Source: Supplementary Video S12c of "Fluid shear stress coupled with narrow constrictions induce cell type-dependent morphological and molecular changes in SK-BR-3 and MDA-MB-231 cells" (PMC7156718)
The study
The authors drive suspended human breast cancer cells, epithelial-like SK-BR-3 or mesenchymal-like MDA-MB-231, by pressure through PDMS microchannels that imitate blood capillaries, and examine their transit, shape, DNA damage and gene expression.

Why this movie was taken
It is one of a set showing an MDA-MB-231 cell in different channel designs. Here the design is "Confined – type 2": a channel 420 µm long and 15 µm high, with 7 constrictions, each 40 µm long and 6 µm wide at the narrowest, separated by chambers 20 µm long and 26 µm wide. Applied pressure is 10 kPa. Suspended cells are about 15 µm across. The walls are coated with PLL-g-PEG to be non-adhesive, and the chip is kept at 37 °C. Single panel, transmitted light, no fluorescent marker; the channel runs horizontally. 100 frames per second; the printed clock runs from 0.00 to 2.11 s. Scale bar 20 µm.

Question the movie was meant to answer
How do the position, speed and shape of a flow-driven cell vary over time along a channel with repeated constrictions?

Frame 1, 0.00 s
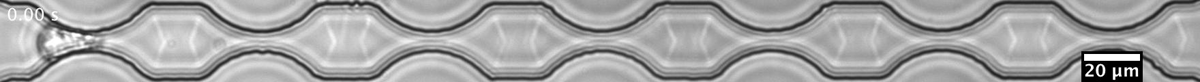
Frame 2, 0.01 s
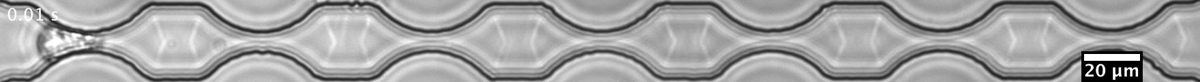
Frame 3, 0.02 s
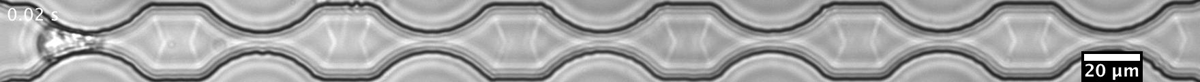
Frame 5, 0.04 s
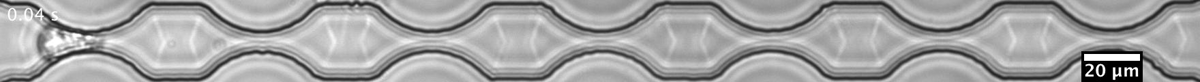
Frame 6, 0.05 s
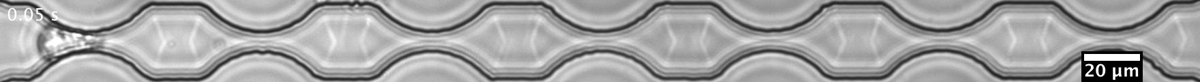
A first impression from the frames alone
The first squeeze costs over ten times more time than any later one. Seen: the cell spends about 1.37 s yielding into the first throat, then crosses each later 60 µm unit in about 0.1 s. In throat 2 it is already a narrow hourglass at 1.44 s, so it skips the stage in which its 12 µm rear slowly narrowed in throat 1. Inference: the first passage produces a deformed or softened state that outlasts the 0.03-0.04 s chamber visit. Retained shape, actin disruption and a deformed nucleus all predict this. The first delay is a minimum because the cell is already partly entered at frame 1.

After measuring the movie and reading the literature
A cell's first tight squeeze is the slowest
A cancer cell pushed through seven narrow gaps creeps through the first for more than a second and then crosses each later one in about a twentieth of a second, a difference the source paper already reports, plots for many cells and puts down to the cell keeping its squeezed shape.

The cause of this effect cannot be tested from these movies: there is no recovery series, drug, knock-down or pressure record. What can be checked is the timing, and it holds.

An MDA-MB-231 cell is pushed through seven 6 µm throats. It spends at least 1.38 s in throat 1, having already entered when the movie starts, and 43-63 ms in each of the six others; each later 60 µm unit takes 90-109 ms. In throat 1 it creeps at 0.10-0.16 px per frame for about 1.1 s, then accelerates. In throat 2, at nearly the same position and length, it moves 18 times faster at first, falling to about 3 times by the middle. Outline length is therefore not the whole account, though matched width profiles are missing.

The first throat is slowest in 4 of 4 cells, one per constricted movie; the difference exceeds tenfold in 3 of 4. An SK-BR-3 cell at 1 kPa waits about 38 s, then clears six throats in about a second. The type 1 cell shows only a 4-5-fold difference. The type 3 cell waits at least 74.7 s on its printed clock, then about 2.4, 4.6 and 0.4 s, so later arrests persist and do not fall steadily. Two cells in a straight channel show no arrest. A chance pressure rise is very unlikely.

Some retained mechanical state after slow creep is the best inference, about 75%. That the retained outline alone suffices is weaker, about 35%: in the main movie chamber elongation may be partly motion blur and fades before re-entry, and the type 1 cell looks nearly round in one chamber. Softening, a deformed nucleus, actin disruption and a lubricating film are not separable in unlabelled images. In another device, HL60 cells allowed to recover fully showed no effect of the first constriction on the second, which fits a memory that fades.

None of this is new. The source paper states that arrest in the first constriction is the main limit and that later ones are crossed with minimal arrest, plots it in Figure 2b-h, and attributes it to a kept deformation. What remains is the matched-position speed gap and the faster middle speed after throat 2, from one cell. A caution: this cell lies beyond the plotted range for its condition, and other S12 movies are also slow against their plots, so pressure or clock is uncertain, although ratios within a movie stand.

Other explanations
1. Wall friction or lubrication film: a slow cell squeezes its film out and rubs; a moving cell enters with a film. For: explains the speed gap at matched position and length, its closing, and fast passage of a nearly round cell. Against: coated walls; S12d stops again for seconds after fast entry. Untested. About 30% as a contributor, 15% as the main cause.
2. Driving pressure rose at about 1.35 s. For: no pressure record was found. Against: throat-1 speed follows position smoothly; 4 of 4 cells show the same order; the paper plots it for 14 and 45 SK-BR-3 cells. About 3%.
3. First throat narrower or dirty. For: a speck delays a later throat in S12b. Against: measured gap 20.8 px against 20.0-20.7 in throats 2-6; throat 7's reading is spoiled by the scale bar. Below 3%.
4. Entry at speed carries the cell in. Against: inertia is negligible at this scale (established knowledge); speed falls to about 2.5-5 px/frame in each throat. About 2%.
5. Frame or clock artefact. Against: no repeated frames; printed clock and frame number agree in the frames viewed. About 1% for the ratio; absolute rates are less sure (see where_in_source_paper).

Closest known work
PMC7156718 (source; opened): same phenomenon, same movies, same explanation, with population data. Not found there: matched-position speeds and the speed drift from throat 2 to 5.
PMC4778142 (nearest other paper; passages opened): HL60 cells through two sequential constrictions; after complete recovery in a serpentine, entry time and velocity in the second are unaffected by the first. This is the long-recovery end of the reader's proposed test, in another cell type and device. Cytochalasin-D shortened entry.
PMC12402161 (word search gave no match): capillary constriction reprograms melanoma cells; no first-versus-later comparison found.
PMC11208511, PMC10366299, PMC10786721, PMC6255798 (abstract openings only): cells in capillary-like constrictions; no first-versus-later result in what was shown.
Unverified leads from memory: Mak and Erickson 2013 (serial constrictions, not found by search); Preira et al. (cited by the source, not opened).

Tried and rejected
Raw background subtraction failed on flicker and jitter, so frames were registered and gain-fitted. Mask tracking of S12b and S12d failed; a central-band track worked for S12b but not for throat 1 of S12d, read from the printed clock instead. The chamber-shape part of a check crashed and was rerun; matched width profiles were not. Searches found only PMC4778142 as a direct comparison. Against my reading: chamber elongation may be partly blur and fades before re-entry; S12b's effect is only 4-5 times and its cell looks nearly round in one chamber; S12d's third stop is longer than its second; unit 2 is slightly slower than unit 1 in the main movie.

